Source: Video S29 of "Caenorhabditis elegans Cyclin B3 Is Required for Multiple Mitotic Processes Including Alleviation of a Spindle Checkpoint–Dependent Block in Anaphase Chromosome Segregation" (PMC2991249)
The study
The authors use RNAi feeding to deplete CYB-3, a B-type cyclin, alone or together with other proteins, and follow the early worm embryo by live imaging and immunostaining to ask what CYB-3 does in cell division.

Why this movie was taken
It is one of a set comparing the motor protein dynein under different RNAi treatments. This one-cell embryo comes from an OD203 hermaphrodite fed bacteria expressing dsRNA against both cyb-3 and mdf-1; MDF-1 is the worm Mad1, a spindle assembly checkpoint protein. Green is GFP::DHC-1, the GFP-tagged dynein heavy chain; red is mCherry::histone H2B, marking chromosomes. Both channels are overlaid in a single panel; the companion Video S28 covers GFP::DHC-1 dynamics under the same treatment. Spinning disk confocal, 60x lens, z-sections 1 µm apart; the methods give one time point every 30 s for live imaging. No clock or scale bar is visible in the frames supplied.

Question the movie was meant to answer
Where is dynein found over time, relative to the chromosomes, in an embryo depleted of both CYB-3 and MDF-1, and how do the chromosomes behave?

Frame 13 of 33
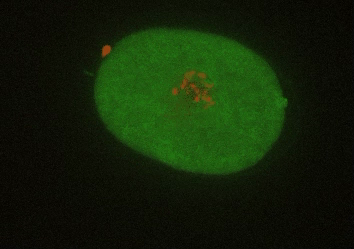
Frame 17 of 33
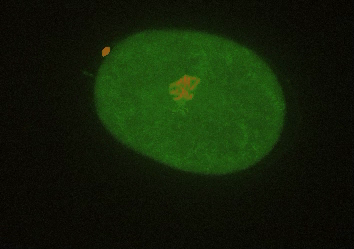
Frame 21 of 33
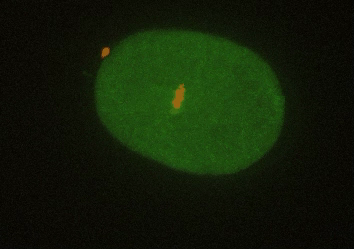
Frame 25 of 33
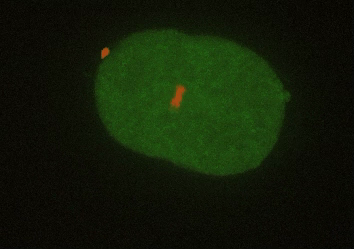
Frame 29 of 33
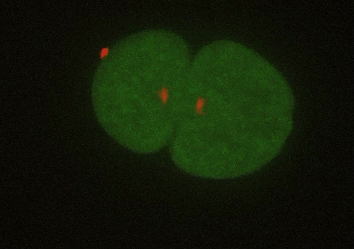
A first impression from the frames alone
Dynein forms a sustained tight coat on chromosomes with little visible spindle or pole pool. GFP::DHC-1 outlines projecting arms and then the plate, staying well above cytoplasm for about 3 min of congression and metaphase, while no spindle cloud or centrosomal focus is resolved. Earlier notes describe a diffuse cloud in the control (Video S21). Known: dynein and the corona proteins that recruit it usually decrease at kinetochores as attachments mature. Inference: CYB-3 loss may shift dynein from spindle to kinetochores or block its poleward release, and this does not need MDF-1. Overlay compression, focus and expression differences could exaggerate it.

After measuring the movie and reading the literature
Cell motor dynein lingers on chromosomes
In one worm embryo depleted of cyclin B3 and the checkpoint protein Mad1, the motor protein dynein coats the chromosomes for about three minutes with only a faint spindle signal, as the authors already reported, although an embryo depleted of cyclin B3 alone keeps a clear spindle halo.

First, what counts against the reading: no FRAP, corona marker or second double-depleted embryo is available, and an embryo depleted of CYB-3 alone does not show the low spindle signal.

The chromosome coat itself is real. The overlay's green has compression stripes under red, so I measured GFP-only Video S28, the same embryo. Dynein is excluded from the nuclear region at frame 14 (0.82 of cytoplasm), peaks at 1.76 at frame 20 and is 1.37 at frame 24; all 7 frames from 18 to 24 exceed every randomly placed mask (maximum 1.09). It falls to 1.18 at frame 25 and background by frame 28. The coat therefore lasts about 3 min but declines, and leaves around anaphase. Beside the plate the spindle zone is 1.08-1.16, against 1.24-1.38 in control and 1.30-1.44 after mdf-1 RNAi; it is weak, not zero. No pole focus is resolved.

Across movies, the coat appears in 2 of 2 CYB-3-depleted embryos, so it does not seem to need normal MDF-1, if that RNAi worked. All 3 embryos with CYB-3 show a cloud beside the plate. I do not claim that their chromosomes lack dynein: overlay artefacts prevent it, and the paper reports kinetochore signal there.

The 'spindle to kinetochore shift' is only partly supported. It fits the double-depleted embryo, but low spindle signal is seen in 1 of 2. In the cyb-3+control embryo a halo along the spindle axis exceeds the lateral signal in 21 of 21 frames, at control strength. Histone signal at the same distance is much lower than the green excess, which argues against simple blur, though channel scaling weakens that test. A block to release cannot be permanent, because dynein leaves here. Excess loading on slowly attaching kinetochores remains an equal candidate; NUD-2 work shows that Spindly and ROD-1 can hyper-accumulate.

The finding is not new. The paper states that after MDF-1+CYB-3 depletion dynein was readily apparent on kinetochores, disappeared just before anaphase, and was not apparent on K-MTs or centrosomes, citing this video and Fig 5C, and proposes failed mobilisation. Fig S6 shows matching dynactin staining, and Fig S7 shows BMK-1 still on the spindle. Figs 6 and 7 give genetic support for a dynein link.

The only residue is the S27 halo, which may qualify 'little or no' spindle dynein. Raw GFP and tubulin stacks from several embryos would decide it.

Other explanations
1) Excess loading onto slowly attaching kinetochores rather than slower release, about 40% as a contributor: signal peaks in congression then falls; prometaphase is prolonged in cyb-3;mdf-1 (Fig 3D, n = 17); nud-2 embryos hyper-accumulate ROD-1 and SPDL-1. Steady-state images cannot separate these. 2) Overlay/codec artefact, under 3% for the coat: brighter in GFP-only S28. It does invalidate overlay plate values under red in S21, S25 and S23, so I claim no absence of chromosome dynein in controls; Fig 5C GFP panels and the text show chromosome/kinetochore signal there too. 3) Focus or projection hides the spindle pool in S28, about 20%, raised because S27 differs; no z-stack to test. 4) Incomplete MDF-1 depletion: not excluded. 5) Blur produces the S27 halo: tested; red histone falls to 4-11% of plate at 6-10 px in 20 of 21 frames (23% in frame 11), while green excess is mostly 35-65% of plate, against simple blur; different channel scaling and chroma coding keep this imperfect.

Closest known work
Nearest: PMC2991249 (opened), the same movie, treatment and conclusion. Left as new: only my ratios, and the S27 spindle halo that sits uneasily with the text. PMC3411242 (opened, passages): cites the dynein-removal model; no dynein imaging in the passages read. PMC7660922 (opened, passages): fly CycB3 activates APC/C; notes the worm arrest needs the SAC. PMC5818066 (opened, passages): nud-2 loss lowers kinetochore dynein but raises ROD-1/SPDL-1; bears on the loading rival. PMC6303103, PMC6224608 (abstract openings only).

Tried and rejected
First threshold mask was too loose in S25 and was dropped there. Overlay green under red rejected as a chromosome measure in controls; S27's plate value has the same fault and swings 1.34-1.93 between frames, so its coat is claimed only as present. GFP-only S20 and S26 were not opened (five-movie limit). S21/S23/S25 late profiles that followed one of two plates were not used. The first blur test crashed and was rerun. Paper passages were read alongside early viewing, before quantification, so measurement was not blind.

